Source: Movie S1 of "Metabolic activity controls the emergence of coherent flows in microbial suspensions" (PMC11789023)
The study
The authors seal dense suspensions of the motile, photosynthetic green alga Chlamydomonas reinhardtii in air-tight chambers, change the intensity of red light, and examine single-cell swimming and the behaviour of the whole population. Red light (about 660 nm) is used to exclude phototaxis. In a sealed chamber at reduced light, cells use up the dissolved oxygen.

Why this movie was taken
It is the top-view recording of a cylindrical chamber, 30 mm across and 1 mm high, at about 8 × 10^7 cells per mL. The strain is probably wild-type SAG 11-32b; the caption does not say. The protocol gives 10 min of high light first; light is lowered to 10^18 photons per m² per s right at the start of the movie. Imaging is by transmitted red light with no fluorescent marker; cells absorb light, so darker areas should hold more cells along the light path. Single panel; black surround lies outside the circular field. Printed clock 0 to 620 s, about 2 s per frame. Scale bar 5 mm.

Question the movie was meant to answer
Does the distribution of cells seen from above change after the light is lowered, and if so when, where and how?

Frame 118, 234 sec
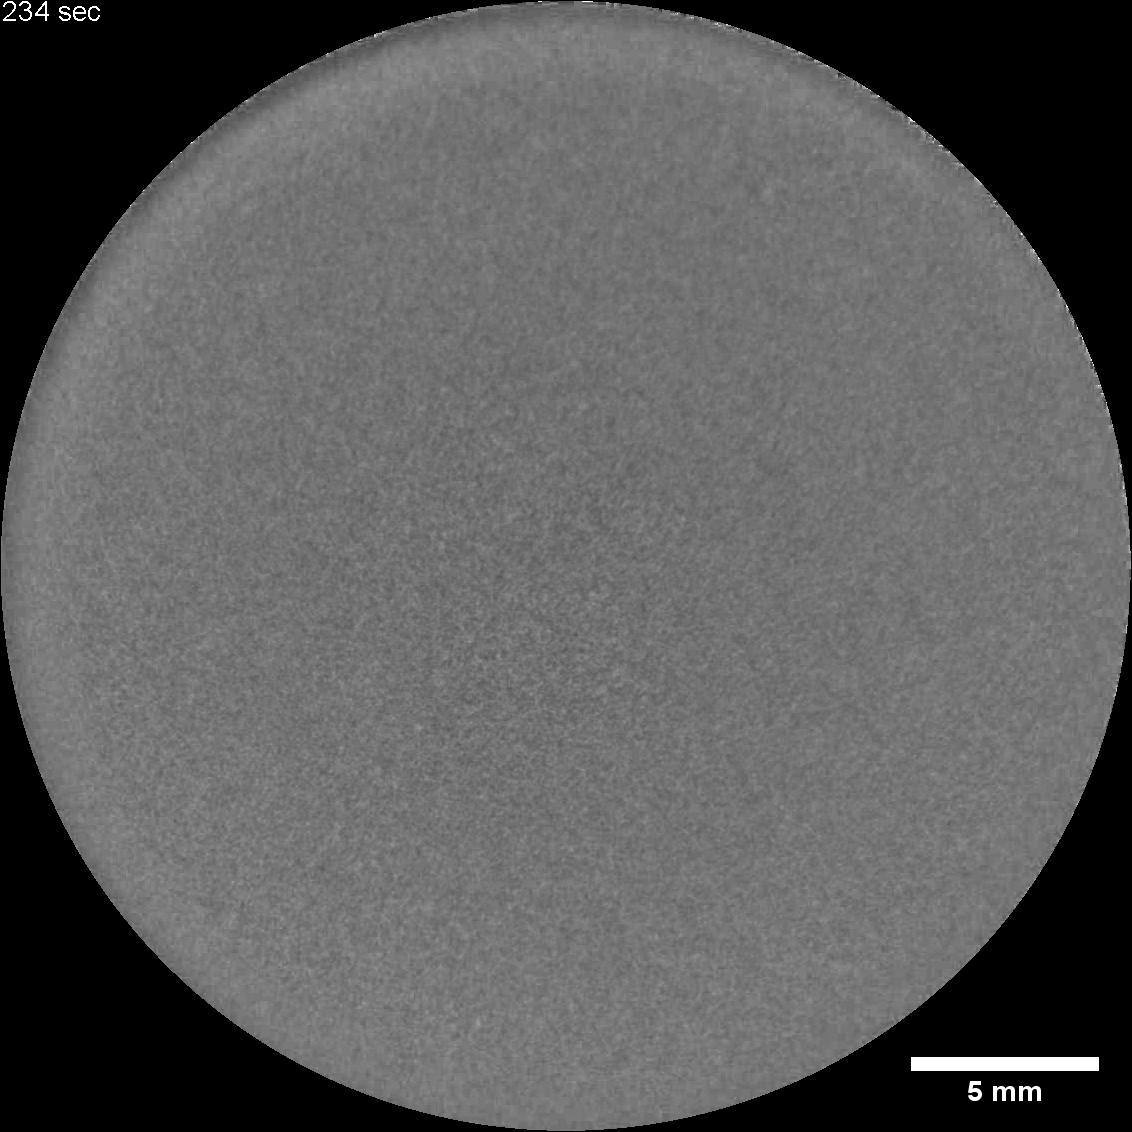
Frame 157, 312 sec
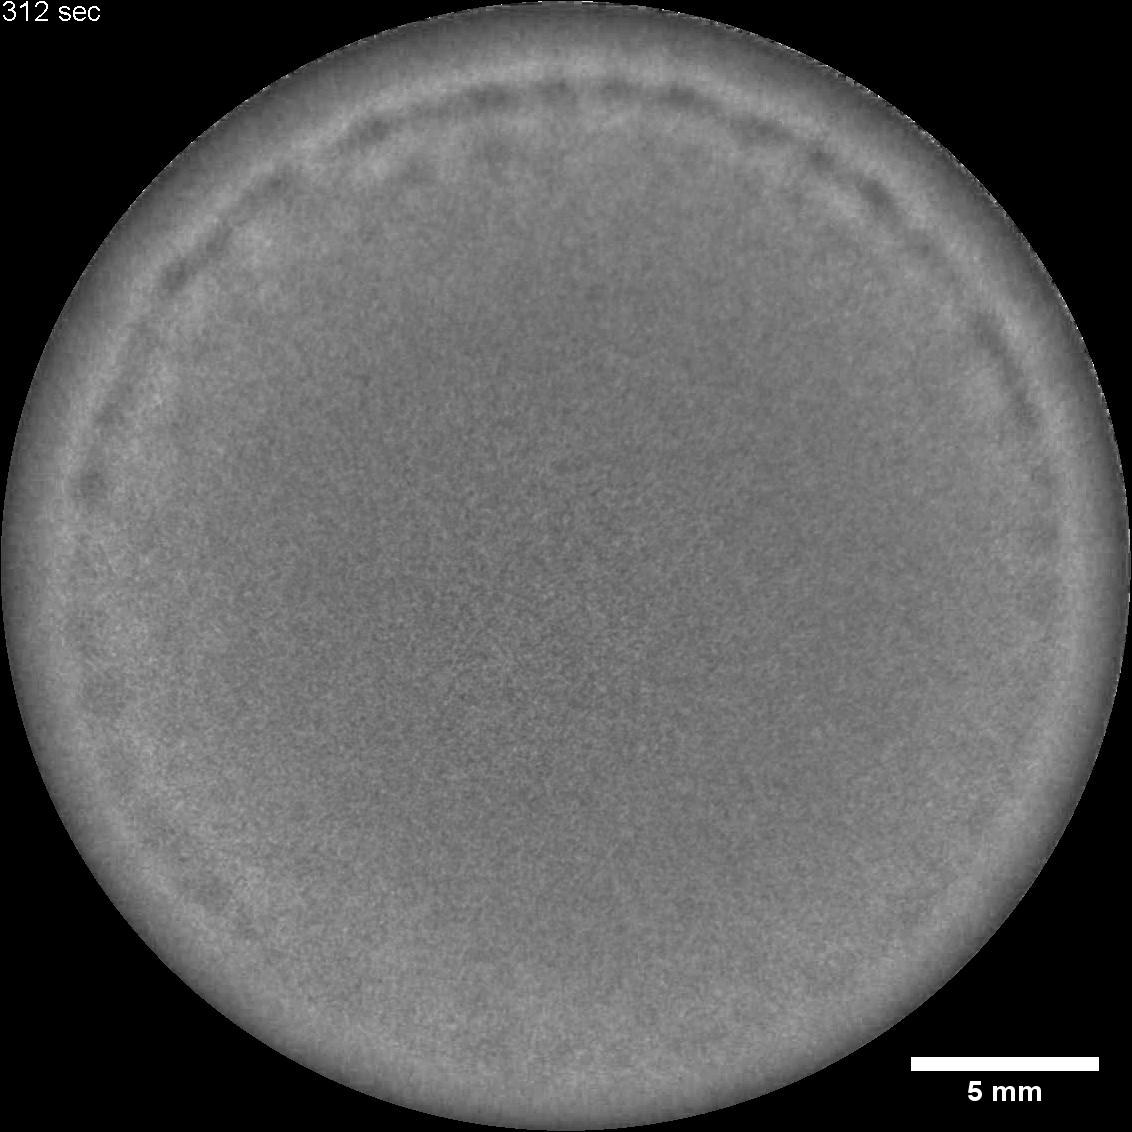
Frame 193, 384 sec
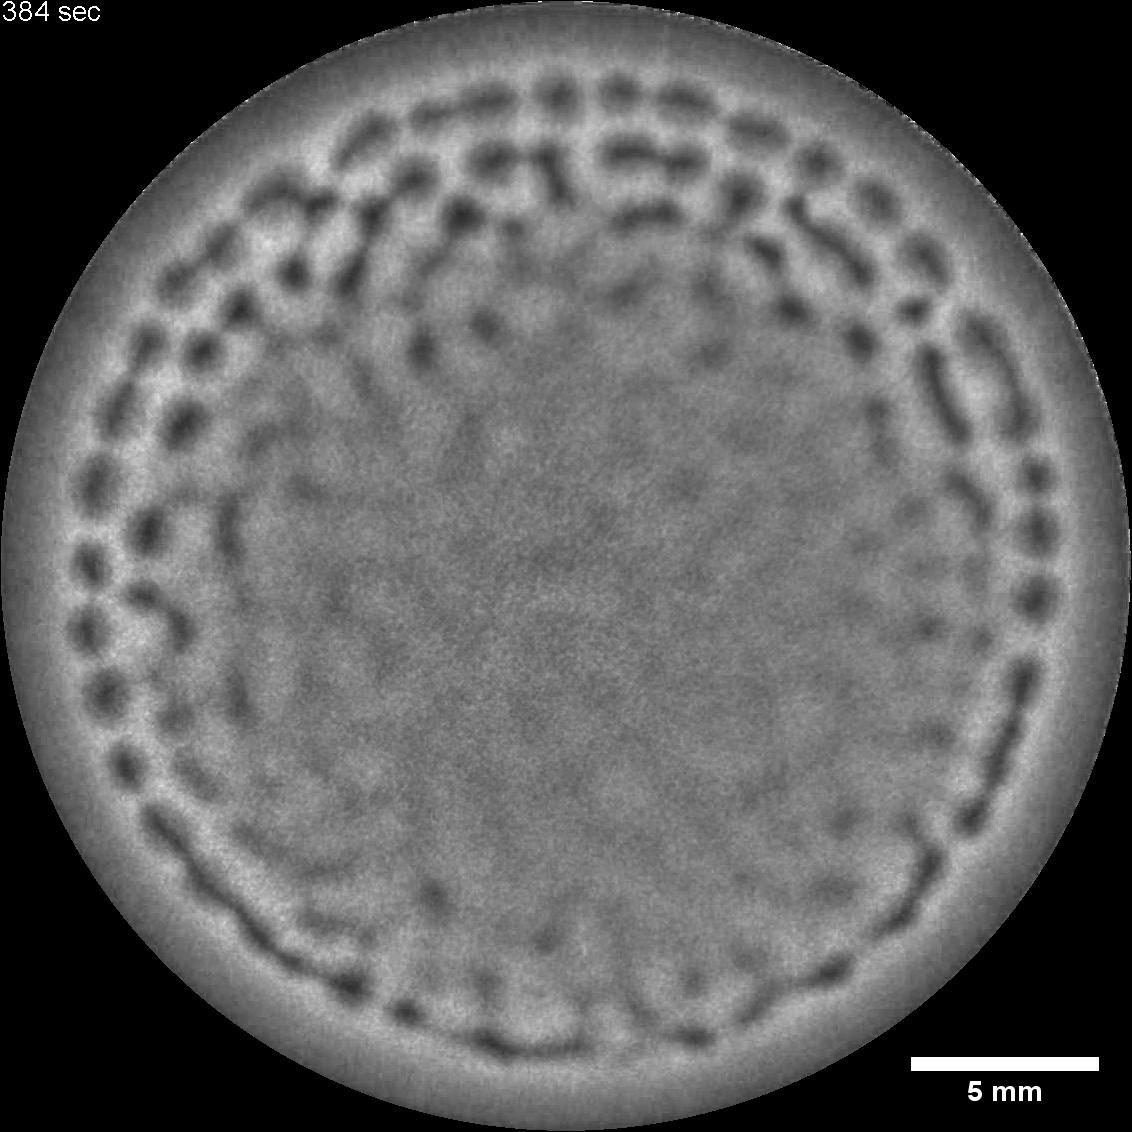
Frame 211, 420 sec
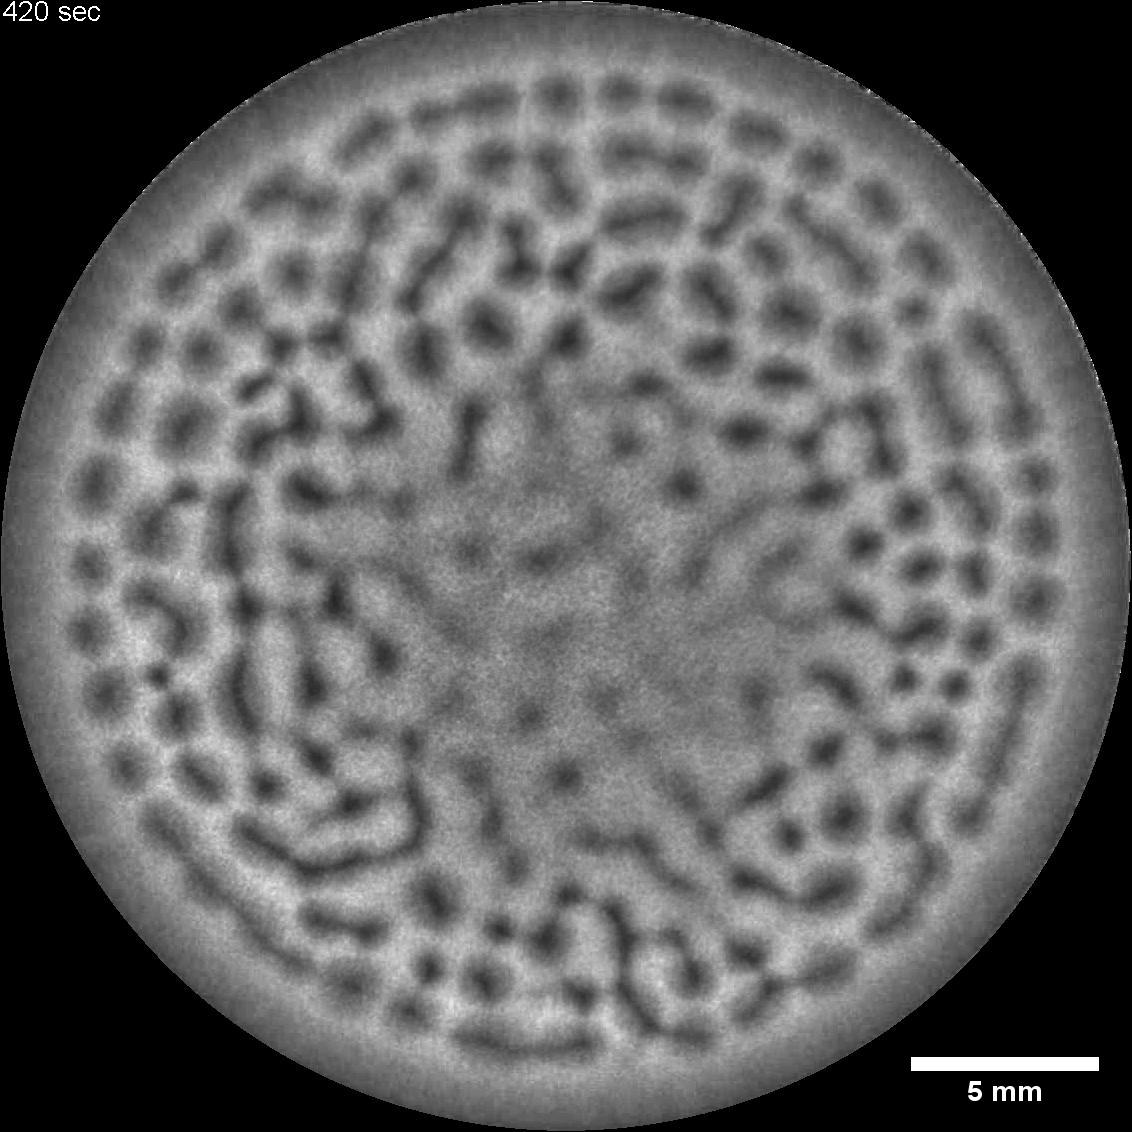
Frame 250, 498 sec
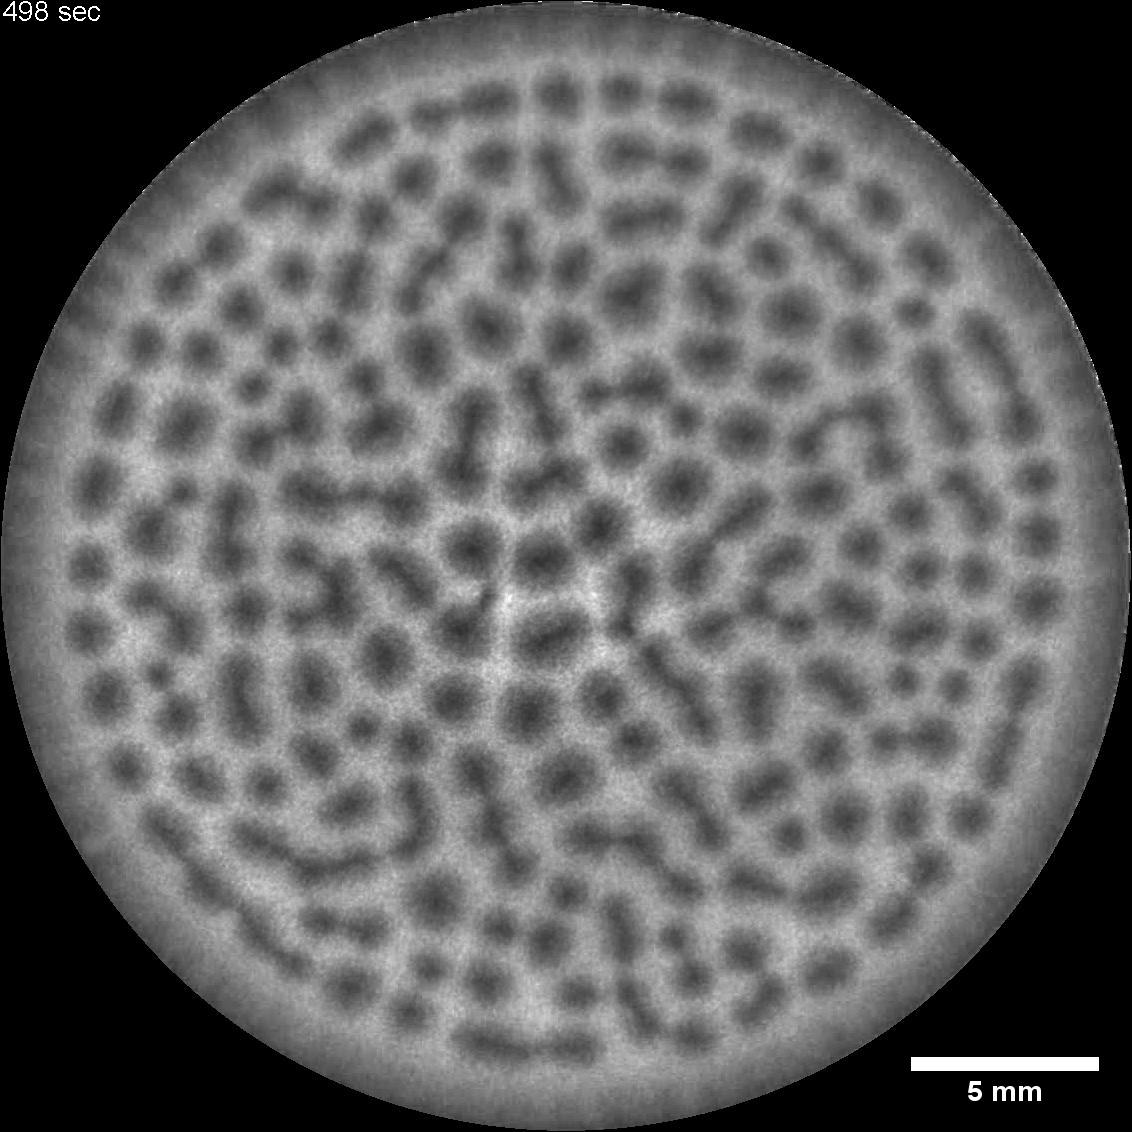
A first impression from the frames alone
The pattern invades inward in rows, and the invasion seems to speed up toward the centre. Frames: after the wall rim (about 218 s), rows appear about 2.3 mm in at 275 to 285 s, then a second row by about 348 s and a third by about 370 s. The front is roughly 9 mm in by 420 s, and the centre fills between about 440 and 460 s. These times imply roughly 25 to 40 µm/s at first, about 70 µm/s in the middle and well over 100 µm/s at the end. Inference: early rows may be seeded by neighbours, while the late interior crosses its own threshold almost together. The result would be a travelling phase and not migrating cells. The onset criteria were not identical for every row, so the acceleration needs measuring.

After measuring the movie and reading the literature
Algal plumes switch on from wall to centre
In one recording, sinking plumes of algae appear first near the chamber wall and last near the middle, with the boundary speeding up about two- to three-fold on the way; weak traces of the inner plumes are there before the boundary arrives, which suggests that many start in place and are not carried inward.

When light is lowered on a sealed, dense suspension of Chlamydomonas, the cells use up their oxygen, slow down, and the layer under the lid sinks in plumes. Do the plumes invade from the wall, does the invasion speed up, and is it a true invasion? What decides the cause, an oxygen map, a known light field or chambers of other sizes, is not available, so cause is untested. Everything below comes from one chamber.

The observation holds. With one fixed threshold, plumes appear at 346 s 2-3 mm from the wall, 396 s at 7-8 mm and 420 s at 12-13 mm. Speed rises from about 83 to 257 um/s, or 63 to 182 with a plateau-scaled threshold; the inner half is faster in 11 of 12 sectors. A synthetic constant-speed front shows a false rise that accounts for part of this. The honest figure is two- to three-fold, less than the first reader implied.

The interpretation is partly supported. Contrast grows at nearly one rate, within 25% of the median in 112 of 120 sector-rings from 3 to 13 mm. The final plume positions are already detectable at 316 s in 16 of 24 sector-zones 6-12.5 mm in, when the front is about 2.5 mm in, against 3 of 24 before onset; by 340 s in 22 of 24. So many interior plumes start in place. A smooth start-time map flattens at its last point, so acceleration needs no special mechanism; onset is close to a function of radius squared.

Several measurements go against the simple picture. The interior is not simultaneous. Regions over threshold stay joined to the wall. After removing a broad tilt, plume onset follows that 2 mm further out weakly (r = 0.25-0.30), so some seeding by neighbours, especially in the outer rows, remains possible. A plume-free brightening moves in first at 68-84 um/s, but it does not predict local plume onset once the tilt is removed (r = 0.03), and the pre-pattern appears ahead of it. It is a companion, not a demonstrated trigger. In the side-view movie a layering change also sweeps in from both ends at about 100 um/s, but slows inward; old columns and uneven light confuse it.

The paper itself states that plumes start at the edges and move to the centre and relates timing to local oxygen use; its figures give only whole-field onset and growth. The group's earlier paper shows the opposite direction with oxygen-supplying walls. What is added is the speed, the equal local growth and the early pre-pattern.

Decisive test: image oxygen under a deliberately tilted light field. A phase wave should follow the tilt with unchanged local growth.

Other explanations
1. Invading front seeded by neighbours (pulled front). For: rows parallel to the wall appear in sequence; contrast ahead of the front falls with a length of about 2.6 mm at 330 s, which times 0.035 /s gives about 90 um/s, the early speed (both models allow this); local onset follows plume onset 2 mm further out, r = 0.25-0.30 after removing the tilt (shared conditions or smoothing could also give this). Against: pre-pattern at 6-12.5 mm in 16 of 24 sector-zones at 316 s. As main cause 25%; as contributor to the outer 3-5 mm about 50%.
2. Migrating cells or plumes. For: early speed is near swimming speed (46-92 um/s). Against: plumes appear in place; inner apparent speeds of 180-260 um/s exceed it. 5%.
3. Uneven light or cell load sets the start-time map. For: a single broad top-bottom tilt carries all sector agreement; S2 is dim at its ends; authors name local cell density. Against: Methods state homogeneous Kohler light; S1 looks flattened, so it cannot be checked. Compatible with the phase wave; 50%.
4. Acceleration is a measurement artefact. For: darker central plumes make a constant front look 1.8 times faster inside. Against: persists with plateau-scaled thresholds, 11 of 12 sectors. 15%.
5. Oxygen leak at the rim. Would delay the wall, opposite to what is seen; wall is steel. Under 5%.

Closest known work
Nearest: PMC11789023 (the source, long passages opened): same inward filling and oxygen idea. Left as new: front speed and its two- to three-fold rise, equal local growth, and the early pre-pattern, all from one movie.
PMC8633776 (same group, passages opened): oxygen use slows C. reinhardtii and gathers them; side walls supply oxygen, so change starts at the CENTRE; no plumes.
PMC12541401 (E. coli droplets, passages opened): oxygen enters at the rim, immotile core; no bioconvection.
PMC12806025 (bacterial plume lattice, passages opened): ordering and merging; no wall-to-centre front in the passages read.
PMC10063821 (Euglena) and PMC6805852 (pattern fronts): search openings only.
Eight searches found no measured front speed for bioconvection onset; they cover titles and abstracts of open papers, so older physics papers may be missed.

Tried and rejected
Brightening as a local trigger: r = 0.71 across 167 sector-rings was due to one broad tilt; 0.03 and 0.01 after removing one or two harmonics, rank 11 of 24 rotations. Even the raw 0.71 ranked 2 of 24. Withdrawn as evidence.
Reader's row-by-row speeds: replaced by fixed and plateau-scaled thresholds. Interior islands as proof of independent onset: few found. Simultaneous interior: rejected; a simulated case gives about 0 s/mm or slightly negative, the real one 4-6 s/mm. S2 mid-depth contrast onset: unusable; first S2 scale failed, redone at 35.5 px/mm. Brightening cannot be followed beyond about 10 mm because it was measured relative to the centre, and its optical cause is unknown.

